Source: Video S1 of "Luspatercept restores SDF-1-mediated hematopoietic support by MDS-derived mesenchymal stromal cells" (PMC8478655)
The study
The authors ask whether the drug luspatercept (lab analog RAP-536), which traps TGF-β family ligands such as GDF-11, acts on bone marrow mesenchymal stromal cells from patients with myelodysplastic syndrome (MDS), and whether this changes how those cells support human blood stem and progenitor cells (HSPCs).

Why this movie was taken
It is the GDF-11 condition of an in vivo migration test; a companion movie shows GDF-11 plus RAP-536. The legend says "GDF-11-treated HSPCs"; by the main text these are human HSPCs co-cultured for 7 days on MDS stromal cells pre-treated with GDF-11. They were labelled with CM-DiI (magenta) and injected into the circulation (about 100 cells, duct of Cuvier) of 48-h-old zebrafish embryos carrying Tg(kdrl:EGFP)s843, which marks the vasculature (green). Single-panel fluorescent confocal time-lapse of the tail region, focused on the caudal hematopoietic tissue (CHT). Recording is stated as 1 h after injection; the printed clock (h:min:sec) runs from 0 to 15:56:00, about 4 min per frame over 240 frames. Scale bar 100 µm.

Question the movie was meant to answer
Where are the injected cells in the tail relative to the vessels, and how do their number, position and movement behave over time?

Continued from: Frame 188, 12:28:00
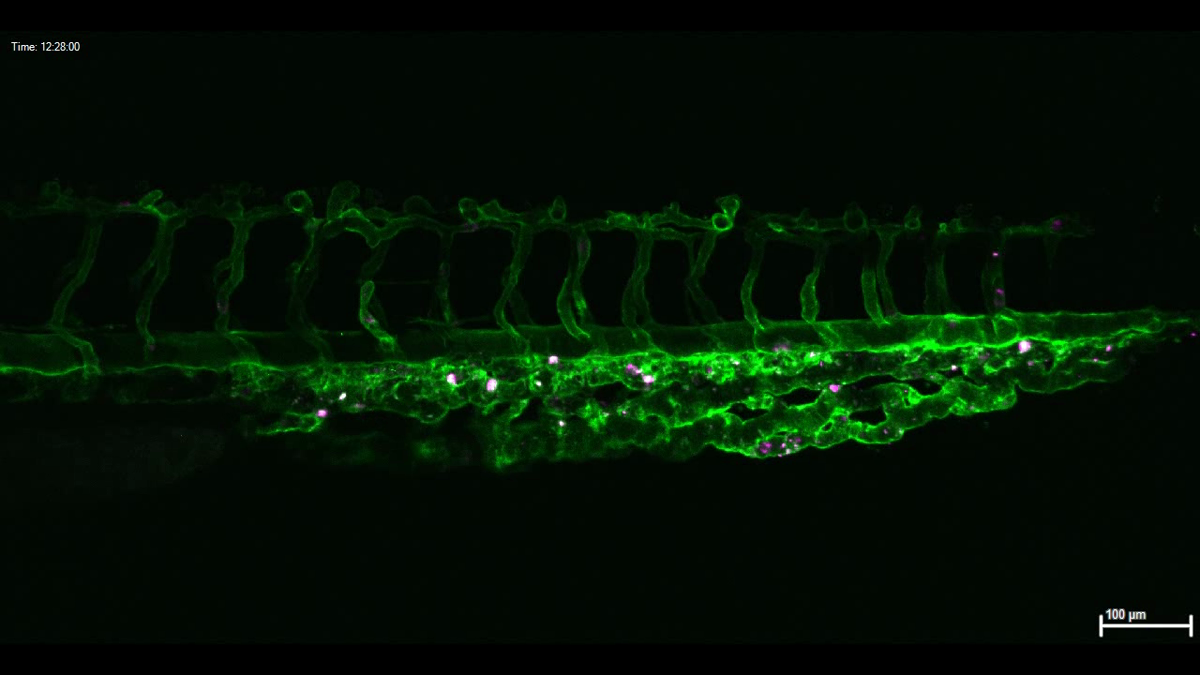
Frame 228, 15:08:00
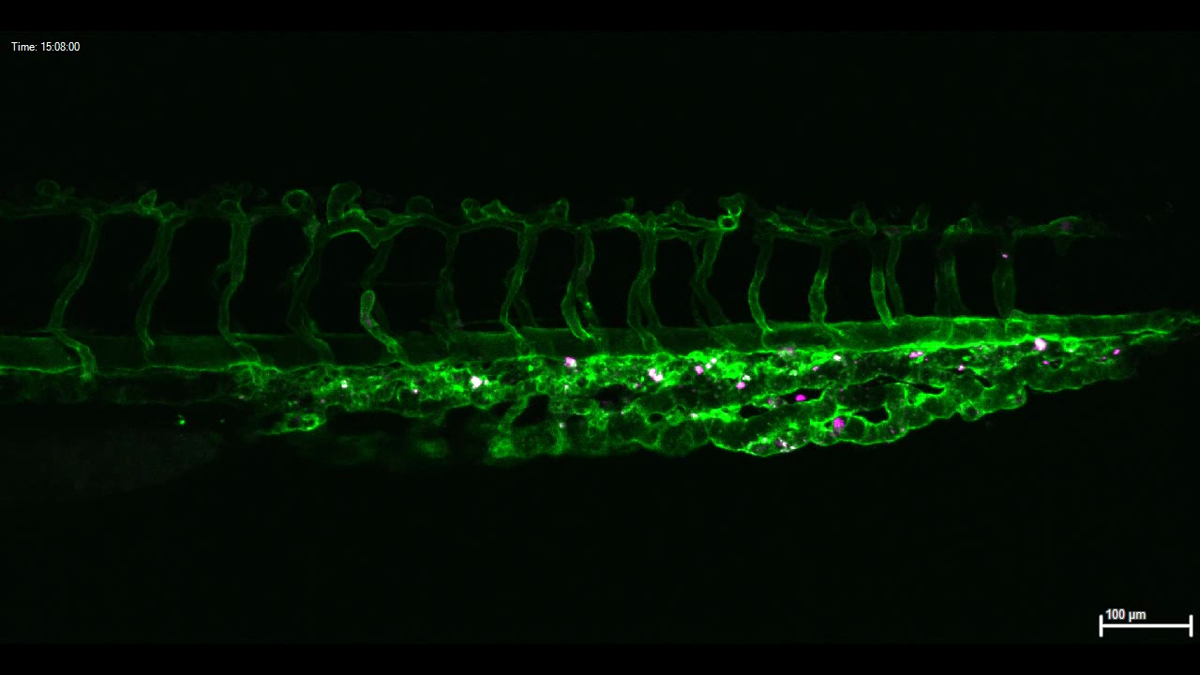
One labelled body now shuttles repeatedly within the venous niche. The body that reached the mid-plexus moves up toward the aortic floor by 12:56, back down and trunkward by 13:20, and up again to the plexus roof by 13:36. It then descends into an avascular gap by 14:24, returns to the roof by 14:40, and is back in the gap at 15:08. The mid-plexus site therefore empties and refills because its occupant comes and goes. Trips of 30–50 µm, up to about 3 µm per minute and roughly hourly, fit crawling across the plexus. Such to-and-fro patrolling is more typical of a host macrophage carrying CM-DiI than of a lodged HSPC, although no marker identifies the cell, and contact with a resident body at the roof could hide a swap.

In an intersegmental vessel over the caudal plexus, a dim body waits until 14:00, climbs about 40 µm by 14:24, then spreads along the dorsal vessel and remains there. At roughly 1.5 µm per minute it is not freely flowing.

In the ventral plexus, a body seen from about 13:44 shifts about 25 µm and then holds for an hour, alternately rounded and elongated, as a living adherent cell would. The caudal-turn body persists, whereas the aortic-floor cell is reduced to a small granular remnant. Of two bright trunkward bodies one remains, by merging, overlap or departure. The older ventral group is reduced to specks, favouring breakdown or phagocytic clearance, while several bodies gather beneath the mid-aorta by 14:56.

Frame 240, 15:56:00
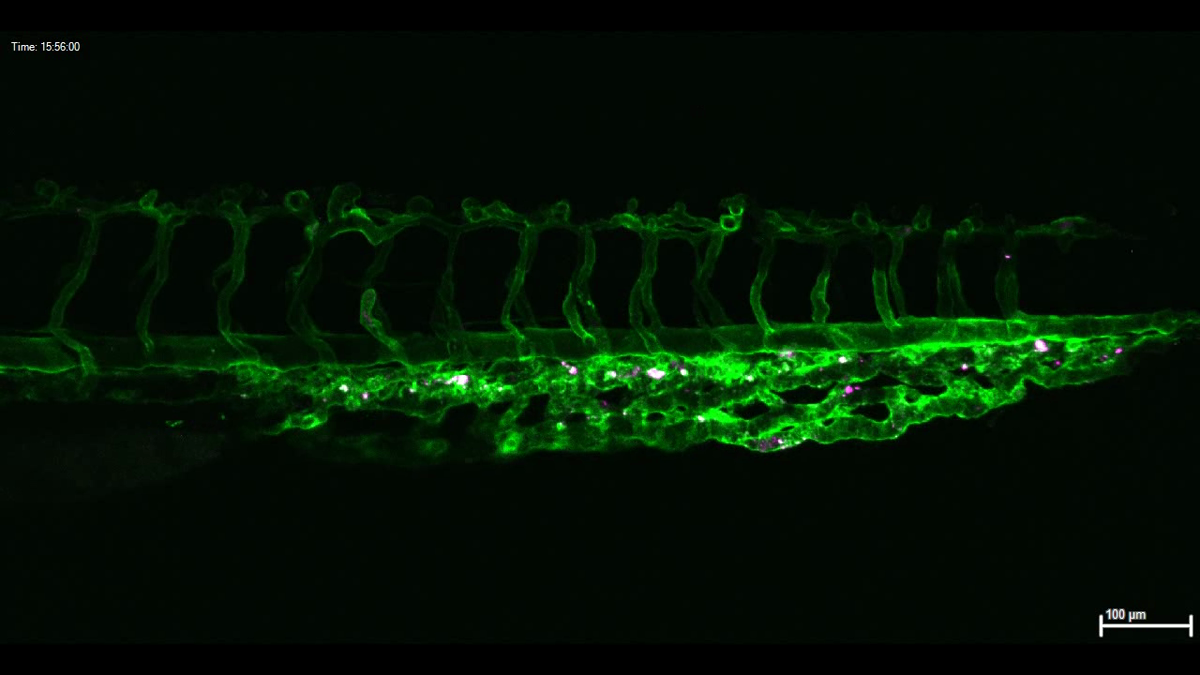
The CHT still retains labelled cells about 17 hours after injection, but retention remains reversible. The ventral body that had held for an hour and changed shape is gone by 15:12, so its apparent adhesion was temporary. The shuttling CM-DiI-positive body stays in the avascular gap until 15:24, joined there from 15:20 by a second bright body that is gone by 15:32. It then climbs once more, reaching the plexus roof by 15:40, and turns back about 30 µm ventrally by 15:52. Its speed of about 3 µm per minute and another reversal fit crawling rather than free flow. Repeating this circuit beside avascular gaps strengthens the case for a patrolling host macrophage carrying label, so exit by an HSPC remains unproven.

A body at an intersegmental root at 15:28–15:32 is gone by 15:36, probably still circulating. Bright label persists at the caudal turn and beneath the mid-aorta, while the older ventral group remains dim and granular, as breakdown or phagocytosis would produce.

Overall, labelled material stays concentrated in the venous niche and covers more of it than at the start, with most relocation local and intermittent. Only comparison with the RAP-536 condition, across several embryos, can test whether GDF-11-treated stroma altered this behaviour.

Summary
The CHT of the zebrafish tail works as a slow-flow venous niche: blood leaving the aorta percolates through a kdrl:EGFP-positive plexus where circulating cells can arrest. Human HSPCs were already there at clock 00:00, about an hour after injection, with roughly a dozen CM-DiI-positive bodies mostly in or against the plexus. Within 24 minutes they separated into lodged and transient bodies, and several left the caudal turn by 00:08. Lodged bodies dominated, while one small body left the vein wall at 1:24, returned to the plexus and then crossed the tail (3:28–4:40) to leave view along the dorsal vessel by 5:48. Further label arrived up to about 7:30. Relocation within the CHT was then common, usually at 1–3 µm per minute with pauses and reversals, and from 12:30 one body shuttled repeatedly between an avascular gap and the plexus roof. From 8:40 the retained ventral body broke into specks and the aortic-floor cell shrank, probably through breakdown and phagocytosis. Label remained concentrated in the CHT at 15:56, but its sites had changed occupants and not all of it need represent intact HSPCs.

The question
The movie answers partly. Position is clearest: CM-DiI label lies mainly in or against the caudal plexus throughout, with occasional bodies in intersegmental or dorsal vessels. Number rises modestly: bright bodies of cell size go from about 10 to 20, and labelled area grows by about 60% up to 7:36, then levels off. Delivery, fragmentation and focus all contribute, so this is not a cell count. Movement combines lodging for hours, abrupt appearance or loss between frames, and slow local travel. The bodies that moved outside vessels or patrolled between them are not proven HSPCs. In other work, zebrafish macrophages engulf grafted human CD34-positive cells within hours (PMC11063059), so extravasation remains unresolved. The companion GDF-11 plus RAP-536 movie has about three times more labelled area at its first frame and more than four times at its last. That is the expected direction, but it is one embryo per condition, with a different field and unknown display settings, and most of the difference was present before recording.

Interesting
First, one labelled body patrols: it cycles roughly hourly between an avascular gap and the plexus roof (12:56–15:56), and earlier another crossed from the ventral tissue to the dorsal vessel (2:24–5:40). Both look more like label-bearing macrophages than lodged HSPCs. Confidence is high for the movements and low to moderate for the identity. Repeating this in a macrophage reporter with a human-cell marker would test it.

Second, a trunkward intersegmental vessel narrows at a waist and becomes a blind, rounded stump by about 10:48, with label trapped inside from 11:04. The dorsal vessel also grows rounded loops. This could be normal pruning, known to involve lumen collapse in other zebrafish vessels (PMC4401649), or obstruction by label. The stump precedes the visible label, which favours pruning. Confidence is high for the shape and low for the cause. Uninjected siblings and flow tracers would help.

Third, the plexus' avascular gaps shrink to about half or less of their starting area between 00:00 and 15:56. In other embryos the caudal vein forms from these ventral capillaries as their loops are lost, up to about 60 h (PMC8318303), so the niche is probably maturing during the test. Confidence is moderate, since brighter EGFP, tail stretch and focus contribute. Volumetric imaging with red-cell velocity measurements could show whether this changes cell retention.

